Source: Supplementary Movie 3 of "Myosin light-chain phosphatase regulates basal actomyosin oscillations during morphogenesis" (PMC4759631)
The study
The authors use live imaging of cultured Drosophila egg chambers, together with modelling, to ask what the myosin light-chain phosphatase catalytic subunit Flapwing (flw) does in the follicle cells, the epithelium that surrounds the germline.

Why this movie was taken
It allows flw mutant and control follicle cells to be compared side by side in one live stage 10 (S10) mosaic egg chamber. Green is Sqh-GFP, the tagged regulatory light chain of non-muscle myosin II. Red is a nuclear mCherry clone marker: cells with red nuclei are controls, and cells without red nuclei are homozygous for the null allele flw[FP41]. Focus is on the basal surface of the epithelium. Single panel, with the image rotated inside a black frame. According to the general methods, stacks of 11–12 confocal slices 0.42 µm apart were taken every 30 s, and maximum projections were used for quantification; 70 frames, no printed clock or scale bar.

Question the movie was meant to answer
How does the basal myosin signal behave over time in flw mutant cells and in control cells, and does it differ between them?

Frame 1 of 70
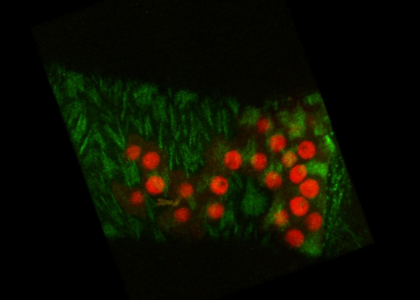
The follicle cells form a one-layered epithelium around the germline, their basal surfaces facing outward. Earlier work showed that at stages 9–10 these surfaces carry parallel actin bundles, on which non-muscle myosin II assembles and disassembles in pulses several minutes apart, squeezing the egg chamber's girth and helping it elongate. Rok-type kinases phosphorylate Sqh, which activates the motor and promotes filament assembly; the phosphatase containing Flapwing reverses this. The mosaic asks whether pulsing needs that reversal: without Flapwing, myosin might stay assembled, or still cycle through some other route.

At the start, many mutant cells, those lacking the nuclear marker, hold Sqh-GFP in streaks running roughly across the chamber's long axis, as expected for myosin on basal bundles. Others show broad patches, including a rounded one in a small mutant group hemmed in by controls. Control cells do not carry less Sqh-GFP overall: averaged outside the nuclei it matches the mutants, but it is concentrated in diffuse patches, brightest next to the nurse cells and weaker in the controls running alongside the large clone. This uneven loading could be pulsing cells caught at different phases, though their prominent nuclei suggest that focal depth also contributes. The fine, punctate fibres beyond the crowded control nuclei probably belong to flattened cells over the nurse cells. One frame cannot separate steady myosin from pulsing myosin.

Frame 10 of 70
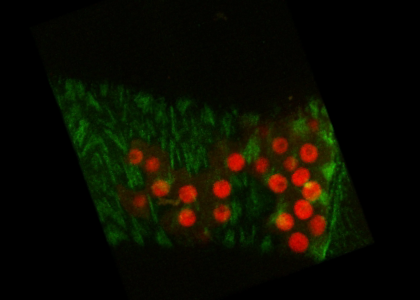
Myosin loading stays largely intact across the big mutant clone, while individual cells elsewhere change separately. Over these nine intervals, about 4.5 minutes if stacks were taken every 30 s, most mutant cells there keep streaks of Sqh-GFP on their basal bundles, with only local changes in brightness. That fits slow myosin turnover without Flapwing, but it is too short to exclude slow cycling.

The rounded cell in the small mutant group behaves differently: its diffuse Sqh-GFP drops by about half between frames 5 and 10, leaving faint streaks, while the mutant cell beside it starts to load at frames 9–10. Opposite changes in two touching mutant cells are hard to explain by focus alone. If this is real basal disassembly, myosin can leave without Flapwing, perhaps through another phosphatase or through Rok activity falling while filaments turn over.

Among controls, one diffuse patch beside a nucleus fades, a neighbouring patch persists, and signal appears over one nucleus near the nurse-cell border from about frame 6. Two controls between the nuclei near the small group already brighten, by about frames 4 and 7, and are dim again by frames 10–11, the first visible rise and fall. Their different timing is compatible with pulsing.

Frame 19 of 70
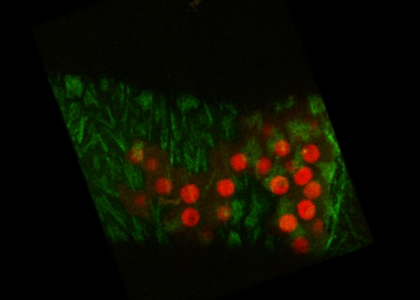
Control cells now go through recognisable myosin pulses, each on its own schedule. Beside the nurse-cell border, one patch of Sqh-GFP in the control region is bright at first, nearly gone by about frames 13–15, and back by frame 19. A control next to the small mutant group gains diffuse signal by frame 13 and loses it by frame 19. A control alongside the large clone, far from the nurse cells, stays low and then loads sharply over its nucleus at frames 17–19, so pulsing is not confined to the nurse-cell end. Neighbours changing in opposite directions argue against focal drift alone, although some nuclei do dim. Assembly and release within minutes fit Rok-driven loading balanced by Flapwing-dependent dephosphorylation.

The large mutant clone keeps its streaks on the basal bundles, with some local sharpening into compact patches, so most of its myosin is still retained.

The small mutant group is different. The rounded cell that faded earlier reloads by frames 15–16, about 5.5 minutes after its first high state, and has narrowed and dimmed again by frame 19. The mutant cell beside it fills by frames 11–13 and stays loaded. Losing Flapwing therefore does not seem to lock myosin on in every cell, and here the cycle is about as quick as in controls; another phosphatase or fluctuating Rok could sustain it.

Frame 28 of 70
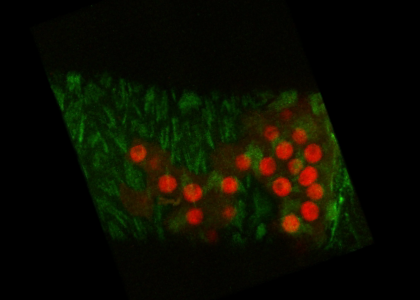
Control cells keep cycling their basal myosin out of step, and several now complete the release half of a pulse. The Sqh-GFP patch that had rebuilt beside the nurse-cell border stays bright until about frame 23, then disperses by frame 27. Patches around two other control nuclei also fade by about frame 25, and the control alongside the large clone finishes its short pulse, peaking at frame 20 and low again by frame 24. A cell beside the small mutant group meanwhile reloads from about frame 22, peaks at frames 25–27, roughly 6 minutes after its last pulse, and is weakening by frame 28. Loss in some controls during gain in others fits timing set cell by cell. Some nuclei enter focus as others leave, so tilt may exaggerate individual changes.

The large mutant clone still holds streaks on most basal bundles, with modest local rearrangement, now over roughly 13 minutes. Net release there appears slow or rare.

The small mutant group again departs from this: its reloaded, narrowed cell is dim and diffuse by about frame 22. The cell beside it holds its load until about frame 22, loses roughly half by frames 25–26 and is refilling by frame 28. This strengthens the case that some mutant cells can unload and reload myosin within minutes, through residual phosphatase activity or changing Rok input.

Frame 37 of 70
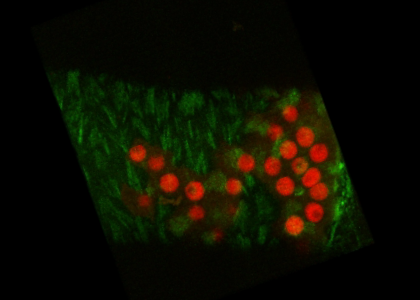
Control cells now show whole myosin pulses: one between the lower control nuclei gains diffuse Sqh-GFP by frames 31–34 and has largely lost it by frame 37, roughly two to three minutes from clear signal to release. A cell just above it runs in the opposite phase, losing its patch by about frame 31 and reloading by frame 37. Nearer the large clone, one patch fades after frame 33 as its neighbour brightens and then shrinks toward its nucleus. The control alongside the large clone loads again, peaking near frame 34 about seven minutes after its last peak, and is low by frame 37, while the mutant bundles next to it hardly change. Opposite changes side by side favour timing set within each cell, although some nuclei also change focus.

The large mutant clone still keeps its basal streaks through about 18 minutes, with only local rearrangement, so net release remains rare there. In the small mutant group, the unloaded cell stays mostly diffuse, but the cell beside it is bright and fibrous until about frame 34 and then thins, and a third mutant cell at the group's tip gathers a short fibre into a brighter patch from about frame 34. Mutant neighbours so close together therefore sit in different phases, and high loading is not obligatory in every mutant cell.

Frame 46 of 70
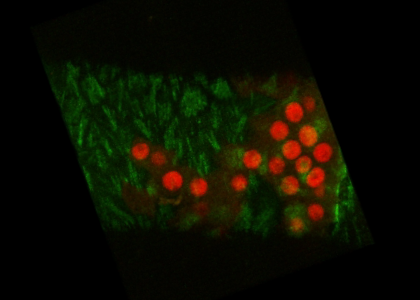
Control cells keep pulsing, and one now shows release followed quickly by reloading. The cell facing the large clone loses its Sqh-GFP patch between frames 38 and 42, then rebuilds it by frame 46, as would be expected if dephosphorylation clears myosin and Rok input then recovers. A nearby control, which had risen with it, unloads over the same period but is still empty at frame 46, while a cell near the nurse-cell border gains signal around frame 41 and keeps it. A compact control focus that had flashed near frame 30 returns, peaks near frames 38–39 and is gone by frame 43, a repeat after about four minutes. The chamber shifts and several nuclei dim, so some gains may be focal, but this mixed timing supports local control.

The large mutant clone retains most basal streaks through about 22 minutes, yet is not static: a few cells build or brighten broad patches, suggesting continued recruitment without matching release, though some at the flank may be tilting into view.

The small mutant group continues to cycle. Its tip cell brightens to about frame 39 and dims by frame 43. The cell beside the once-rounded one thins to a narrow fibre by frame 40 and reloads by frame 46, and diffuse, faintly fibrous signal returns to the once-rounded cell by frames 43–45 after a low phase of several minutes. Cycling without Flapwing is therefore visible here, irregular but not clearly slower than in controls.

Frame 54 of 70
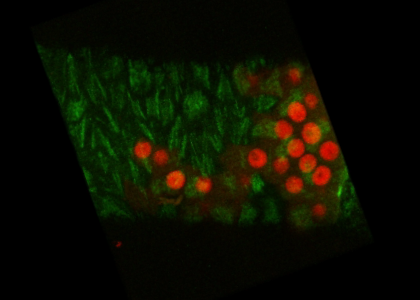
Neighbouring control cells again exchange loaded and unloaded states. The control facing the large clone keeps its Sqh-GFP patch until about frame 51, then loses it almost completely by frame 54, while the cell just above it starts loading around frame 48 and stays loaded. A third control, beside the small mutant group, fills and partly empties within about three minutes, nearly in step with the first, so neighbours are not always opposed. Its nucleus also leaves focus, so that case is weaker, but the opposed pair fits locally timed assembly and release. Two controls alongside the large clone load by frames 53–54, and the compact control focus returns near frame 48.

Mutant cells can also move from low to high myosin. In the small group, the tip cell concentrates Sqh-GFP into a compact patch again from frame 49, its second and stronger load, about seven minutes after the first. A wedge-shaped mutant cell reaching between controls brightens as its outline tightens by about frames 51–53, probably because myosin loading contracts its basal surface, though contraction alone would also concentrate signal. Both remain loaded at frame 54. Most of the large clone still retains its streaks at about 26 minutes, with some local redistribution. The chamber is now tilting, so cells at the flank below the small group are slipping out of view and their dimming is not good evidence of release.

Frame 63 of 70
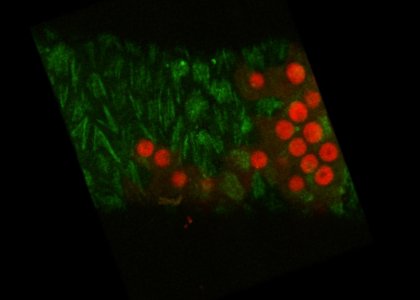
Paired control cells swap myosin states again. The control facing the large clone, emptied by frame 54, starts reloading Sqh-GFP around frame 59 and is well loaded by frames 60–63, about six minutes after its last peak, while the cell just above it unloads between frames 58 and 62. Both nuclei stay in focus, so these are probably real, locally timed changes, although the movie does not report Rok or phosphatase activity. A control nearer the small mutant group also empties by frame 57 and refills from frame 60, in step with the first. The unloading of two controls farther along the clone edge is less certain, because a nucleus there sharpens as the signal fades.

After about 31 minutes, the large mutant clone remains loaded and some cells gain myosin. Several turn streaks into broad patches, and one at the clone edge builds a compact focus to about frame 61, probably through continued recruitment or local contraction. In the small group, the compact patch spreads into a longer one by frames 55–57 and loses about half its intensity by frame 59 without emptying. The wedge-shaped mutant also eases, dimming by about a quarter until frame 60 and brightening again by frame 63. This suggests that without Flapwing a cell can partly relax and reload while retaining much of its myosin.

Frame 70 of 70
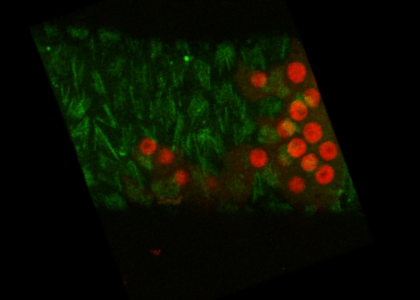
Control cells pulse to the end, while some mutant cells now relax as well. The control facing the large clone clears its Sqh-GFP by about frame 67 with its nucleus in focus, so that load lasted only minutes. A control above it fills from frame 66 and stays loaded, and one between the upper nuclei gains signal. Controls farther along the clone edge also exchange states, each apparently on its own timing.

The wedge-shaped mutant, compact until about frame 65, rounds out and dims but keeps its myosin; its two peaks lie about six minutes apart, close to the control interval. The compact focus at the clone edge spreads too, and the small group's patch brightens modestly to about frame 65, then loosens into fibres. In the large clone, one broad patch near the flank shrinks sharply by about frame 65 while another stays bright, so release there is less rare than earlier notes implied, though tissue tilt may add to changes at the rim.

Over about 34.5 minutes, most cells in the large clone retain basal myosin while controls, including those alongside it, repeatedly empty. Mutants in the small group and at the clone's nurse-cell end instead rise and fall at about the control pace. Flapwing therefore seems to favour full release in much of the epithelium without being essential for cycling; another phosphatase or varying Rok input probably carries the rest.

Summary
Follicle cells tension their basal surface by loading myosin II onto parallel actin bundles. Work elsewhere shows that Rok activates Sqh, that Flapwing's phosphatase reverses this, and that Rok and Flapwing themselves cycle with basal myosin, Rok about a minute ahead and Flapwing about a minute behind (PMC5865161). Over about 34.5 minutes, assuming 30 s per frame, control cells repeatedly gained and lost diffuse Sqh-GFP patches, mostly out of step, though some neighbours rose together. A control beside the small mutant group peaked near frames 14, 26, 37, 50 and 63, about 6 minutes apart. One facing the large clone emptied by frame 42 (20.5 min), reloaded by 46, emptied by 54 (26.5 min), refilled by 60–63 (about 30 min) and cleared by 67 (33 min). A control alongside the large clone, far from the nurse cells, also pulsed, near frames 4, 20, 34, 52 and 67.

The large mutant clone kept myosin on most basal bundles throughout, while individual streaks sharpened, broadened or shifted. Not all mutant cells were steady. In the small group, a rounded cell lost about half its signal by frame 10 (4.5 min), reloaded by 15–16 (about 7 min) and dimmed again by 22 (10.5 min); a tip cell peaked near frames 39, 53 and 65. A wedge-shaped mutant peaked near 53 and 65. These intervals resemble the controls'. Probably Flapwing assists release, while another phosphatase activity or changing Rok input allows cycling without it.

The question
The movie answers this partly. Average Sqh-GFP is similar in the two genotypes, so the clearest difference is in dynamics. Local signal changes over 3 minutes by about 22% of its mean in controls and about 9% in the large clone (frames 1–45). Controls level with much of the large clone change by about 14%, so a difference remains at matched position but is smaller. The small mutant group changes as much as controls, about 22%. The clearest control cycles are in frames 37–46 and 54–67; the clearest mutant ones are in frames 1–22 and 34–65. Loss of Flapwing thus goes with steadier myosin in the large clone, but does not abolish pulsing or slow it in every cell. Focal changes, chamber tilt after about frame 40 and few cells prevent firm estimates of period or amplitude. One mosaic without rescue cannot prove that Flapwing loss alone causes the difference.

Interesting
Mutant cells differ with setting: the small group, bordered by controls and nearer the nurse cells, cycles far more than the large clone. Controls too vary more near the nurse cells, so position explains part of this; neighbour mechanics or leftover Flapwing could add to it. Confidence is moderate for the pattern and low for the cause, given few cells. Elsewhere, lowering the phosphatase's regulatory subunit made pulses larger and slower rather than stopping them (PMC5865161). Tracking many clones by size and position, with flw rescue, would test it.

Some mutant bundles at the end away from the nurse cells form chevrons, visible in frames 1, 19 and 70. Persistent myosin may stabilise misaligned bundles, though curvature or normal regional variation could do the same. Persistence is fairly certain, cause is not. Phalloidin and collagen IV staining in matched controls, plus Sqh-GFP photobleaching, would help.

Myosin at the nurse-cell border changes from short or punctate fibres (frame 1) to a long cable (19) and then bright clusters (37). The border may carry changing tension, or flattened cells may move through focus. Confidence is low; the genotype of those cells is unclear. Deeper stacks with a membrane marker and laser cutting could distinguish these.

